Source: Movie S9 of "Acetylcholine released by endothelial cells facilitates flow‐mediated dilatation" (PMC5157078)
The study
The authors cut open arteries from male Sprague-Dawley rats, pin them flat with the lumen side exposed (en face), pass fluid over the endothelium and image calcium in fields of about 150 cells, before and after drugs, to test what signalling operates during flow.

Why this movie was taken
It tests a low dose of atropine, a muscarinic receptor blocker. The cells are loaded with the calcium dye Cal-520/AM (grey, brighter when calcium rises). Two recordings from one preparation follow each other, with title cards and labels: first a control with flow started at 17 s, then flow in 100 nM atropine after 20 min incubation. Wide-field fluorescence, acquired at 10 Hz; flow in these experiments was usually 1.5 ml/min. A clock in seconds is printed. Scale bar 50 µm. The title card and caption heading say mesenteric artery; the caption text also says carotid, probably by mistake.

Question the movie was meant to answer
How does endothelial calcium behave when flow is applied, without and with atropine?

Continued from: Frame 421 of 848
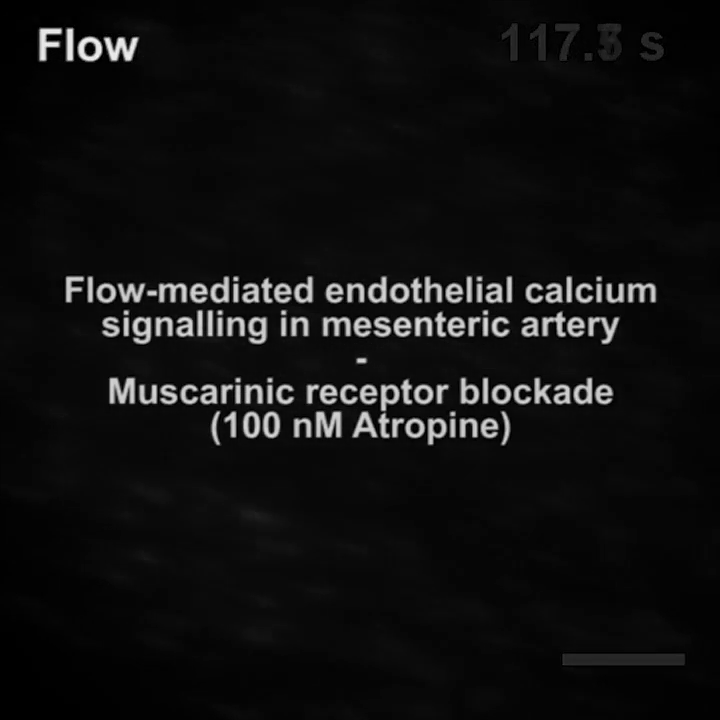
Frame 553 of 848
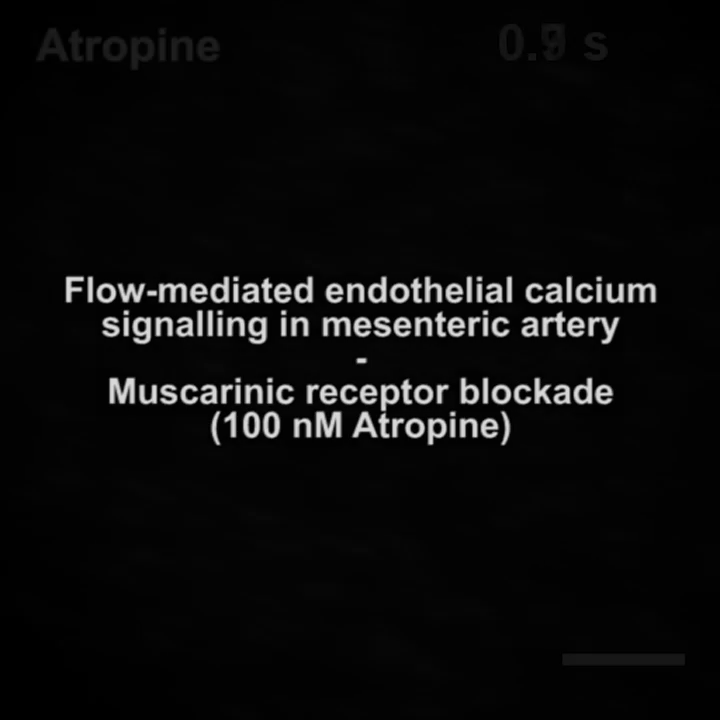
The endothelium has now had its 20 min in atropine, and the second recording is just fading in under the title, its clock at less than 1 s. Only the faintest slanted streaks show, probably the same ordered sheet. No cell stands out yet, including the persistent responder of the control, but the fade is too deep to say whether its calcium has recovered.

The seconds before flow will matter as much as the response. Atropine should leave the endoplasmic reticulum, its IP3 receptors and the gap junctions intact, so spontaneous single-cell rises like those in the control would show that these cells can still release calcium. A lost burst alongside such rises would point to a missing muscarinic input, whereas a wholly silent sheet could also mean rundown or dye loss.

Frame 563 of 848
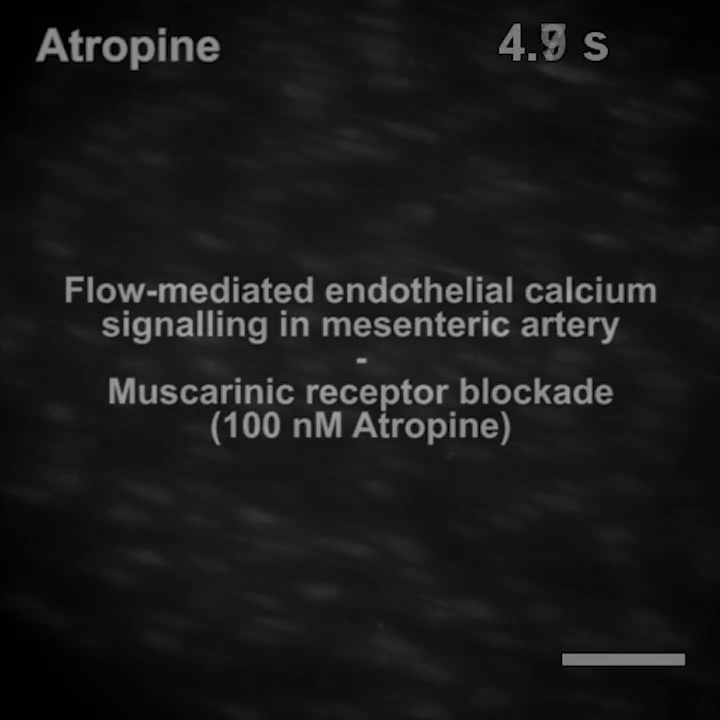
The endothelium is at rest in atropine, about 14 s before flow, and it still fires by itself: a cell toward the right side rises about 40% above its own level near 3 s and is settling by 5 s, while the rest of the sheet brightens only with the fade. So at least one cell can still raise calcium with its muscarinic receptors blocked, probably through IP3 receptors. Slanted, dye-loaded bodies fill most of the field in the same places as before, so the sheet has kept its order, and many cells still hold Cal-520, which suggests that their membranes are largely intact after the incubation.

The persistent lower-left responder can be recognised by its position. It is still among the brighter cells there, as it already was before the control flow, but it no longer towers over its neighbours as it did through the control's fade-out. Its calcium has therefore recovered to about its resting level, which favours a reversible rise over lasting overload from damage.

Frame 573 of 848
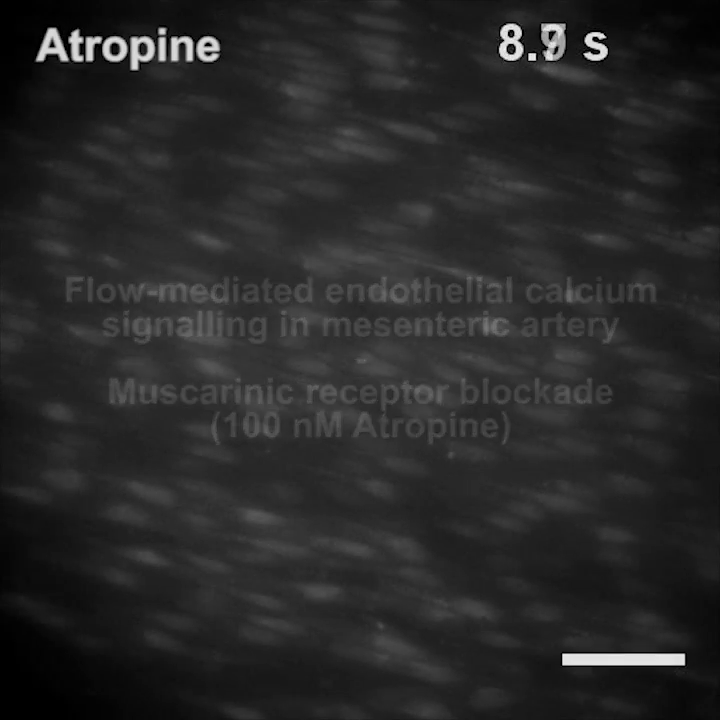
The endothelium goes on firing spontaneously in atropine while it waits for flow. Between about 5 and 9 s a cell near the upper left rises some 60% above its own level at 5.6 s, one at the left margin about 30% near 7 s, and one above the centre about 35% near 9 s, each alone and each fading within a few seconds. This is much like the control before flow, when at least four cells fired in a similar time. Spontaneous release therefore does not visibly need muscarinic input, as expected if basal IP3 is enough to open its receptors now and then.

That matters for the test to come. The store, its release channels and the dye all work in these cells, so a failure to answer flow could not be put down to cells that are unable to signal. The persistent lower-left responder sits at its resting level. Absolute resting calcium cannot be compared between the two recordings from brightness alone, so the useful test is whether these cells rise from this baseline when flow begins.

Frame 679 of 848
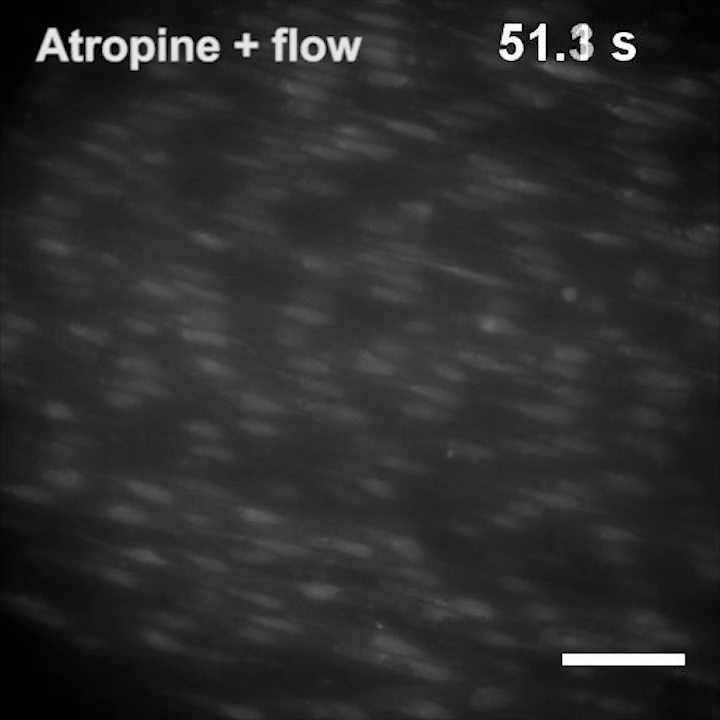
With its muscarinic receptors blocked, the endothelium does not mount the flow burst, even though it keeps firing by itself and flow reaches it. A cell just below the centre spikes strongly at 17.6 s, before the label marks flow at about 19 s. As that label appears the sheet jolts by about 0.3 µm, as it did in the control, so fluid is dragging on it again. The typical cell nevertheless stays within about 1% of its pre-flow level over the next ten seconds, whereas the control sheet doubled.

The left margin is an exception: a diffuse brightening starts with flow, peaks near 22–23 s and is gone by about 35 s. The cells there do not sharpen, so it is probably light from cells responding just outside the field, and a local remnant of the flow response cannot be excluded.

Single cells also fire later. One near the top centre peaks at 28 s and again at 39 s, two others near 32 s, one above the centre at 39 s and one in the lower right near 45 s. Atropine has thus removed the coordinated response, not the ability to release calcium. The simplest reading is that flow makes acetylcholine available, probably from the endothelium itself, and that muscarinic receptors, probably M3, drive IP3 release. Any direct mechanical entry alone is too small to show in most cells.

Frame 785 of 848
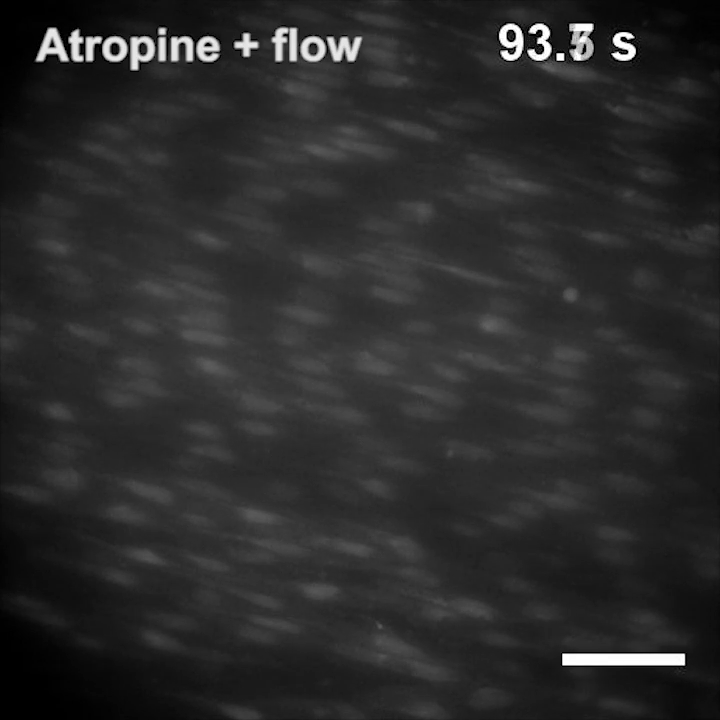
The endothelium mounts no delayed burst in atropine from 51 to about 94 s, although flow is on, but single cells still fire. One in the lower right rises near 61 s, one in the upper part of the sheet near 70 and 78 s and weakly near 88 s, and one at the lower-left margin near 89 s, each without its neighbours. The upper cell repeats every eight to ten seconds, so slow repetitive release can run with muscarinic receptors blocked, presumably on basal IP3. Any acetylcholine building up during flow has not visibly overcome the competitive antagonist.

The rest of the sheet only drifts downward by a few per cent, as bleaching would give. Over the same stretch of the control it stayed about a fifth brighter than before flow, and clear single-cell rises were roughly seven times as frequent. The sustained phase of the flow response therefore also seems to depend on muscarinic input, probably by keeping IP3 high enough for frequent store release. The lower-left cell that stayed bright in the control remains flat here.

Rundown remains possible in this preparation, and the images do not report shear itself, although the sheet was displaced similarly when flow began in both runs.

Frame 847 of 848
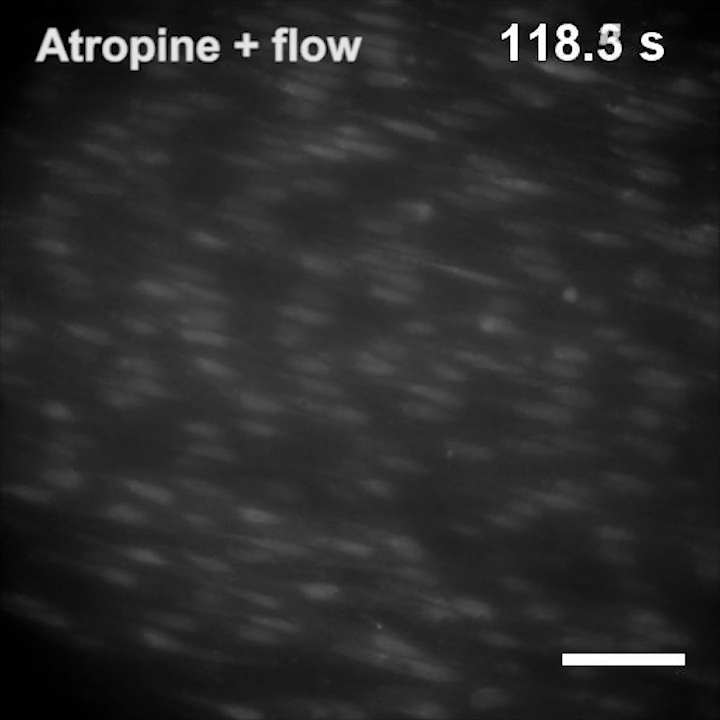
The endothelium ends its atropine run still without a flow burst, while a few single cells keep firing. One in the upper left peaks near 98 s, and two to the right near 103 s. The most striking is a compact cell above the centre, which rises from about 97 s, is strongest near 103–105 s and falls almost to its starting level by 118.5 s. It takes seconds to build and more than ten to clear, slower than the control upstrokes, so slow entry may fit better than regenerative IP3-receptor release. It is about 10 µm across and sits at one end of an oval body that fired early in the control burst, so it belongs to the sheet or adheres to it, and could be part of that cell or a smaller one overlying it.

Across both recordings, blocking muscarinic receptors removes the burst and most of the later activity but leaves occasional single-cell release. This supports acetylcholine acting back on the endothelium as the main link between flow and calcium. The movie shows neither acetylcholine release nor its source. It has no time-matched repeat, but in the study's companion carotid recording a second flow without the drug evoked a rise as large as the first, which makes rundown less likely.

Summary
The endothelium behaves as a sheet of coupled but individually responding cells that turn flow into calcium signals, probably through IP3-driven store release. At rest it was quiet but not silent: at least four cells fired by themselves in the first 9 s of the control. After flow began at 17 s, scattered cells fired within 0.5–2 s, neighbourhoods joined, and the sheet doubled in brightness by about 22.4 s, with at least two thirds of the measured cells taking part. Typical cells rose in about a second and fell over several. The sheet then stayed above rest, by about a third at 34 s and 15–20% near 100 s, while single cells kept firing at about one clear rise per second, some rhythmically.

After 20 min in atropine, the same cells, recognisable by position, still fired spontaneously before flow. When flow started at about 19 s there was no burst and no plateau. Clear single-cell rises continued, but about seven times less often than in the late control. The simplest model is that flow makes acetylcholine available, which acts back on endothelial muscarinic receptors to raise IP3.

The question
Flow alone evokes a fast, staggered burst in most cells, followed by a long phase of raised calcium and repeated single-cell spikes; with 100 nM atropine both are nearly abolished. Frames 175–193 show the burst and 193–405 the sustained phase. Frames 599–847 show the atropine response: occasional single-cell rises, and a transient diffuse brightening at the left margin, probably from cells outside the field.

The movie answers clearly how calcium behaved in these two runs, but only partly why. Block of muscarinic receptors fits best, because the cells kept their dye, their positions and their spontaneous release, and the sheet was displaced similarly when flow began in both runs. This movie lacks a second flow without drug, a washout and an acetylcholine challenge. In the companion carotid recording, however, a repeated flow responded as strongly as the first, and the response faded when atropine was added during flow, so rundown is a less likely explanation. Other work found that blocking TRPV4 channels strongly reduces the flow response of rat mesenteric arteries and their cultured cells (PMC4780030), so calcium entry may act alongside acetylcholine. Neither acetylcholine release nor its source is visible.

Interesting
1. Cells fired at different delays, first far apart and then in neighbourhoods, with the left third of the sheet tending to lead by one to two seconds (frames 175–187). Neighbours' timing was only slightly more alike than chance. Rat arterial endothelium has clusters of cells with similar acetylcholine sensitivity, denser in M3 receptors, that pass signals to neighbours (PMC4836367), which could produce this. Confidence is moderate. Repeating flow in both directions, then mapping acetylcholine sensitivity in the same field, would test it.

2. Spontaneous firing survives atropine, but frequent firing during flow does not (frames 131–149, 211–399, 557–577, 599–847). One cell that fired before flow spiked about every 12 s in the late control, and a lower-left cell stayed about 50% above rest during control flow yet was at rest and flat in atropine. Muscarinic drive may set how often cells release, rather than whether they can. Confidence is moderate. Adding atropine during flow in this artery, or removing external calcium, would test it.

3. Some cells glowed broadly, then kept compact bright ovals that faded over seconds (frames 183–193). Nuclear calcium may outlast the cytosolic rise and affect transcription. Confidence is low, because overlapping cells could mimic this. A nuclear stain with confocal imaging, or a nucleus-targeted calcium sensor, would decide.

